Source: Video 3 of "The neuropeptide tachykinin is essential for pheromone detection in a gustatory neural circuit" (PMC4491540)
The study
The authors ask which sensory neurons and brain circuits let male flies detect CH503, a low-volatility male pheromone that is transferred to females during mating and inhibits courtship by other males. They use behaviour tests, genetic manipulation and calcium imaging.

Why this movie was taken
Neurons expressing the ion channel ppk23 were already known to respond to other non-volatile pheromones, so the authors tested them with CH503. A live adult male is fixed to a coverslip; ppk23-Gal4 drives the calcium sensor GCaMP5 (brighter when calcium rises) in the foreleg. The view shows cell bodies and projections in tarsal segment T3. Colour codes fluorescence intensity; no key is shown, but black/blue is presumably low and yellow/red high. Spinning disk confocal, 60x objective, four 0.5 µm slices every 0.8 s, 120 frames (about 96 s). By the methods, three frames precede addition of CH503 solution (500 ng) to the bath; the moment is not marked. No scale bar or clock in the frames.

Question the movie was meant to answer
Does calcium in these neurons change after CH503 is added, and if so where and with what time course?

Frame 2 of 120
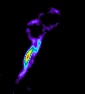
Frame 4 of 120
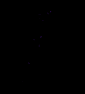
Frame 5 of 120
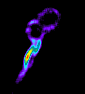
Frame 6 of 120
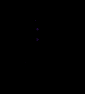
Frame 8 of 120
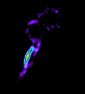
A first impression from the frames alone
The two paired neurons' processes diverge: one strengthens while its neighbour weakens. Seen: early views (2, 5, 12, 27) carry both processes strongly. At frames 109 and 120 the near-side core is at the top of the display, while the farther process is no stronger and at 120 clearly weaker. Views matched for near-side level give the fairest comparison: in 8 and 15 the farther process is clearly present at an intermediate level, but in 113 it is nearly absent although the near-side core is similar. Known: other work pairs ppk23 neurons of different tuning in some leg bristles, and neurons sharing an insect sensillum can inhibit each other electrically (shown for fly olfactory neurons). Inference: CH503 could excite one cell while the other adapts or is inhibited. The rival is a slow tilt that takes the farther process out of focus; the farther cell's cap rising while its process falls suits tilt, or calcium compartments within one cell.

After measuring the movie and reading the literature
Apparent neuron divergence is mostly sideways leg drift
In one recording, two neighbouring taste-neuron fibres in a fly's leg seem to part ways in brightness, but the tissue slides sideways during the recording, the same split appears inside a single fibre, and each fibre's flashes stay about the same size, so slow movement explains most of it.

Two ppk23 neurons lie side by side in this leg segment. The first reader saw the near process strengthen while its neighbour faded, and suggested that CH503 excites one cell while the other adapts or is inhibited. The idea is reasonable: some leg bristles pair ppk23 cells tuned to male and female pheromones, and fly olfactory neurons sharing a sensillum inhibit each other electrically.

The tests that would decide it, a calcium-insensitive red reference and a solvent control, do not exist for this movie. What follows is one pair of cells in one recording.

The change is in the pixels. With colours decoded back to numbers, the far-to-near ratio at fixed positions falls from 0.49 to 0.32.

Three tests argue against diverging cells. First, the pattern follows edges. Left and upper-left edges of both neurons gain while right-facing edges lose. The near process is itself split: its right-to-left ratio falls from 0.89 to 0.27, and 16 of 16 late bright frames lie below all 12 early ones. One fibre cannot diverge from itself by inhibition between cells.

Second, the tissue moves. The near ridge, shaft and far ridge lie left of every early frame in 16 of 16, 15 of 16 and 14 of 14 late measurements. The movie appears to show change from its black first frame, so a moving fibre would brighten on its leading side and darken on its trailing side. That step is inference.

Third, the flashes hardly change. Their size is 178 early and 171 late in the near process, 77 and 72 in the farther one. What grows is a pedestal under the near process, present even when the farther one is dark. Frames 8 and 15 against 113 were therefore not a fair match.

Several measurements go the other way. The upper stretch of the farther process keeps its level (74 to 72), but next to the junction it drops from 92 to 59 even when followed. A rigid shift improves the late fit from 0.58 to 0.83 yet overpredicts the farther process, 59 against 38. Tilt, stretch or focus change probably accompanies the drift, and a small real loss is not excluded.

The paper does not report the divergence and pooled adjacent ppk23 cells. A full flash in frame 2 falls among the three pre-stimulation frames, so flashing itself cannot be assigned to CH503 here.

I judge displacement the main cause at about 80%. The causal step remains untested without the raw stacks.

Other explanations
1. Tilt or defocus taking the farther process out of focus (first reader's rival), about 12% as main cause. For: incomplete translation fit, unequal shifts, rim, junction loss. Against: upper far stretch keeps its level (74 > 72). Untested: depth cannot be recovered from the movie. Probably contributes.

2. Opposite calcium changes in two cells, one excited and one adapting or inhibited, about 4%. For: M and F ppk23 cells of different tuning are known; fixed-pixel ratio falls; junction loss. Against: flash sizes nearly unchanged in both, stable slope in 7 of 7 windows, and a larger split within one process. Not excluded: it needs a red reference.

3. Slow calcium rise in the near cell only, about 3%. For: near peaks 0.41 > 0.49 and near signal in far-dark frames 0 > 59. Against: the gain is on left edges while right edges fall.

4. Bleaching or saturation, about 1%. Bleaching does not create paired edge gains and losses; near saturation would reduce, not create, divergence.

Side issue: near and far flashes correlate at 0.92, and a full flash falls in frame 2, within the three frames Methods call pre-stimulation. Whether flashes are motion, acquisition flicker or spontaneous activity was not separated.

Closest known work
Nearest opened: PMC3967927 (passages): some leg bristles hold two ppk23 cells, F for female and M for male pheromones; it raises non-synaptic interaction between them. Same: ppk23 leg cells, GCaMP, spinning disk. Differs: single bristles touched with known pheromones; no CH503 and no within-pair decline in the passages read. What would be new is CH503-driven opposition within a pair, which this movie does not establish, so nothing is left as new.

PMC6451019 (passages): electrical lateral inhibition between fly olfactory neurons sharing a sensillum; mentions coupling of bee taste neurons. Same: proposed mechanism. Differs: organ and method.

PMC9518861 (passages): movement produces false fluorescence changes; a calcium-insensitive channel helps correct them. Same kind of artefact. Differs: moving animals, two channels.

PMC4695383, PMC3305452 (search abstracts only; not opened).

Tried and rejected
Whole-image phase correlation gave 1.1 pixels of column offset; not relied on because clipped images bias it. A top-pixel far/near ratio still fell (0.51 > 0.29): counted against my reading at first, but it mixes in the near pedestal and the junction. The eight strongest far frames in rows 42-46 read 0.222, 0.227, 0.220; after testing 7 windows this flatness proved local to the upper stretch, so the claim was narrowed. Pure translation kept as partial support only. Matching frames by near brightness rejected because late near signal includes the pedestal. The cap's row position showed no clear vertical drift (9.79 to 9.85). The first script failed on mixed image formats.

